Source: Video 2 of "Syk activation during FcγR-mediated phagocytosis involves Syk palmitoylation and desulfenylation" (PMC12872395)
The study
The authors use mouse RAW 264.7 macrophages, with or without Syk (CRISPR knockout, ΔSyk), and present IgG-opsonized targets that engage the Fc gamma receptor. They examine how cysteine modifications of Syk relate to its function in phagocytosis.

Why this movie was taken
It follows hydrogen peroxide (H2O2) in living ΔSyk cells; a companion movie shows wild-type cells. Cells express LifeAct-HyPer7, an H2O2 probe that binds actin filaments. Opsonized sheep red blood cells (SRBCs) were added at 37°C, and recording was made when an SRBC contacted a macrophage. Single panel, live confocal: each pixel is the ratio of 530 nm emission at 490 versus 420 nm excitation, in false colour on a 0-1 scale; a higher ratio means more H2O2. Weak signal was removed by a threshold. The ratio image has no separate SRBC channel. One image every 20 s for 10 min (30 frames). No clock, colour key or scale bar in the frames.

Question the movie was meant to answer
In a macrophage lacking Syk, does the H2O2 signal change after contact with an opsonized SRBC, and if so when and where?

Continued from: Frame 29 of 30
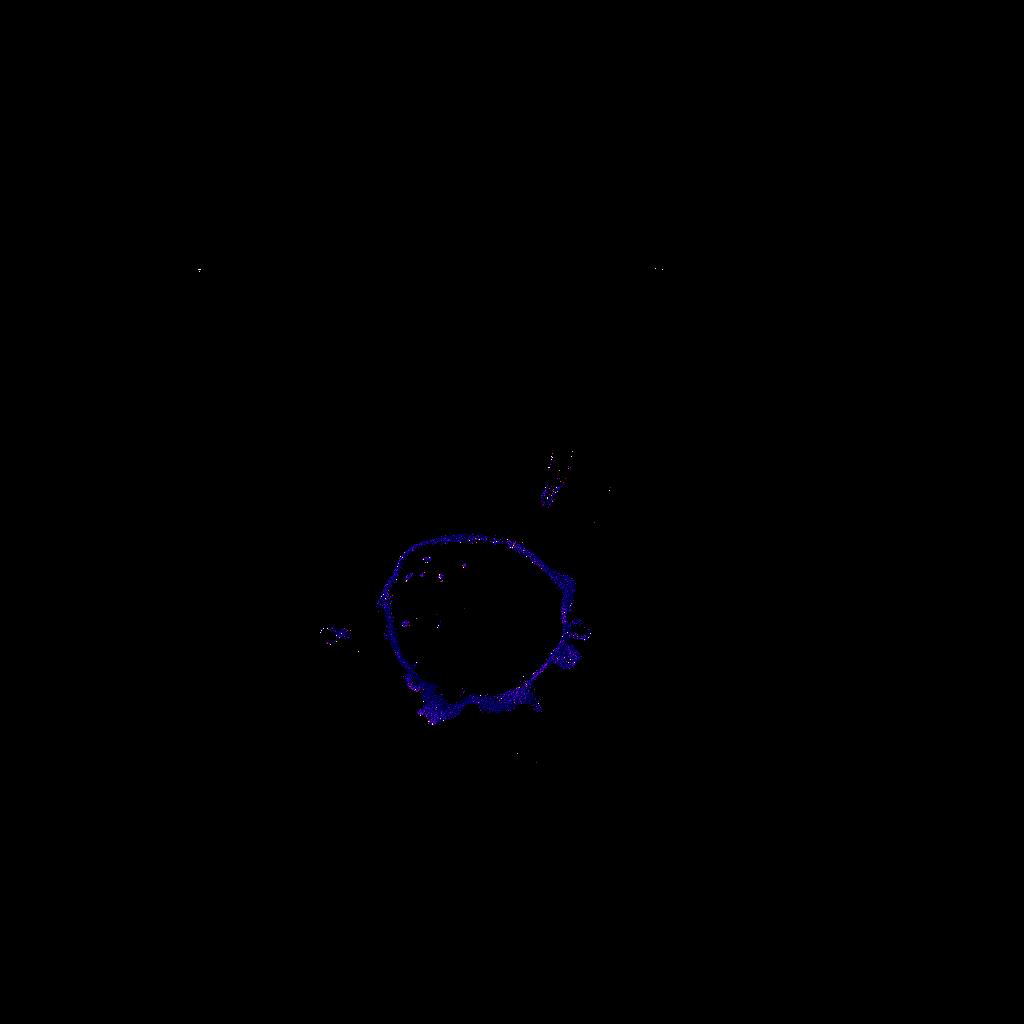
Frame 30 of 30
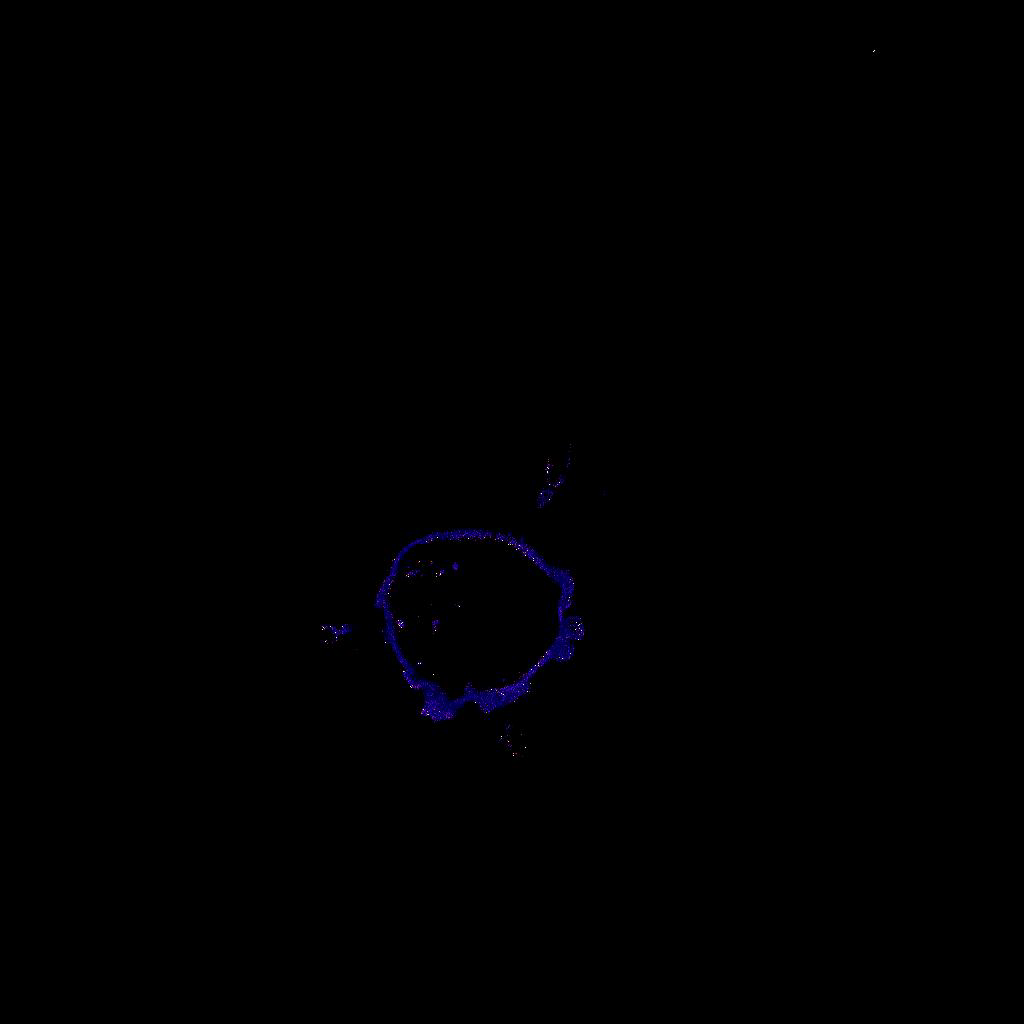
The Syk-deficient macrophage ends the recording at 580 s still remodelling actin, with HyPer7 reporting low cortical H2O2 that is modestly above its starting level, about 0.055 against 0.04. In the last 20 s the thin loop beside the collapsed ring fills in to a small knob and the solid patch settles flatter against the cortex, so this loop too looks like a folding ruffle. Its bright pixels are scattered through dim actin, while the denser patch reads low. A short actin spur now points inward between the broad ruffles, where the faint arc had been; it is probably a membrane fold, and no cup surrounds it. New specks beyond that side may be a protrusion entering the plane.

Across the movie, ruffling persists without Syk, but no deep cup or strong focal oxidant burst appears; the only change is a slow, slight rise, largest along one ruffled flank. The wild-type companion cell builds an open actin cup by 160 s and closes it about 20 s later with a strong HyPer7 rise at its leading edge. The contrast fits Syk coupling Fc gamma receptors to cup assembly and NADPH oxidase. Because the SRBC is unseen, poor receptor engagement or contact outside this plane remains possible in this single cell.

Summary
In macrophages, IgG-bound Fc gamma receptors normally recruit Syk, which relays the signal to actin assembly and helps activate NADPH oxidase, a source of H2O2. In peritoneal macrophages, deleting Syk abolishes Fc gamma receptor cups, which otherwise form in 2-3 min [PMC7948798]. This cell lacks Syk, and LifeAct-HyPer7 reports H2O2 only where actin is dense: the cortex and ruffles.

The ratio starts low around the whole cortex, about 0.04 on the 0-1 scale, and creeps to about 0.06 by 480 s before easing slightly. It rises earlier and further in one tapering ruffle, from 80 s. Actin keeps remodelling. Folded ruffles form small rings by 80 s, and several protrusions shrink or leave the plane by 240-320 s. The cortex between two broad ruffles bows inward by 320 s and stays bowed. On the flank next to the tapering ruffle, a branched ruffle curls into a ring by 400 s, draws against the cortex by 480 s and becomes a solid patch by 560 s, with no vesicle seen inside. No deep phagocytic cup appears, so actin remains dynamic without Syk while H2O2 changes little.

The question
No strong or focal H2O2 burst is visible in the actin of this Syk-deficient macrophage. There is a slow, slight rise around the shell, largest along the flank with the tapering ruffle and the ring. In that ruffle the share of pixels above 0.1 goes from almost none to 8% by 80 s, reaches about 16% near 480 s and falls to about 8% by 560 s. It could be weak oxidant, probe drift or noisier ratios in thin actin.

In the wild-type companion, an actin cup opens by 160 s and closes about 20 s later, with a local mean ratio near 0.3 at its leading edge; no comparable patch of this cell exceeds about 0.17. This supports a missing cup response without Syk. The answer is still partial: each movie shows one responding or non-responding cell, the SRBC is unseen here, so no region can be assigned to contact, and out-of-plane or cytosolic H2O2 could be missed. Replicate cells with visible targets are needed.

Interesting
1. The ring collapses against the cortex without a visible vesicle (400-560 s). While open, its lumen is only about half as wide as the vacuole left by uptake in the wild-type movie, assuming equal zoom, so it is unlikely to hold a whole SRBC. Macropinocytic-type folding may start without Syk but fail to seal, or a ruffle may simply fold flat. Confidence in the collapse is moderate, and in failed sealing low. Fluid-phase dextran with fast z-stacks in both genotypes would test this.

2. The tapering ruffle carries a weak, lasting HyPer7 rise from 80 s, next to an inward bow that persists from 320 s and gains an actin spur at 580 s. This could be residual, Syk-independent oxidant at a stalled SRBC contact, or thin probe and a fold between ruffles. The bow is wide enough for an SRBC but too shallow to enclose one. The small ratio difference is clear; a stalled contact is a guess. Labelled SRBCs, with and without IgG, imaged in 3D with an H2O2-insensitive HyPer7 control would distinguish them.

3. Small spots recur inside the same half of the cell, and similar spots appear in the wild-type cell, so they do not depend on losing Syk. They may be endosomal or Golgi-associated actin, with unreliable ratios because they are dim. Confidence that some are real is moderate, and in their identity low. Organelle markers and actin depolymerization would test this.

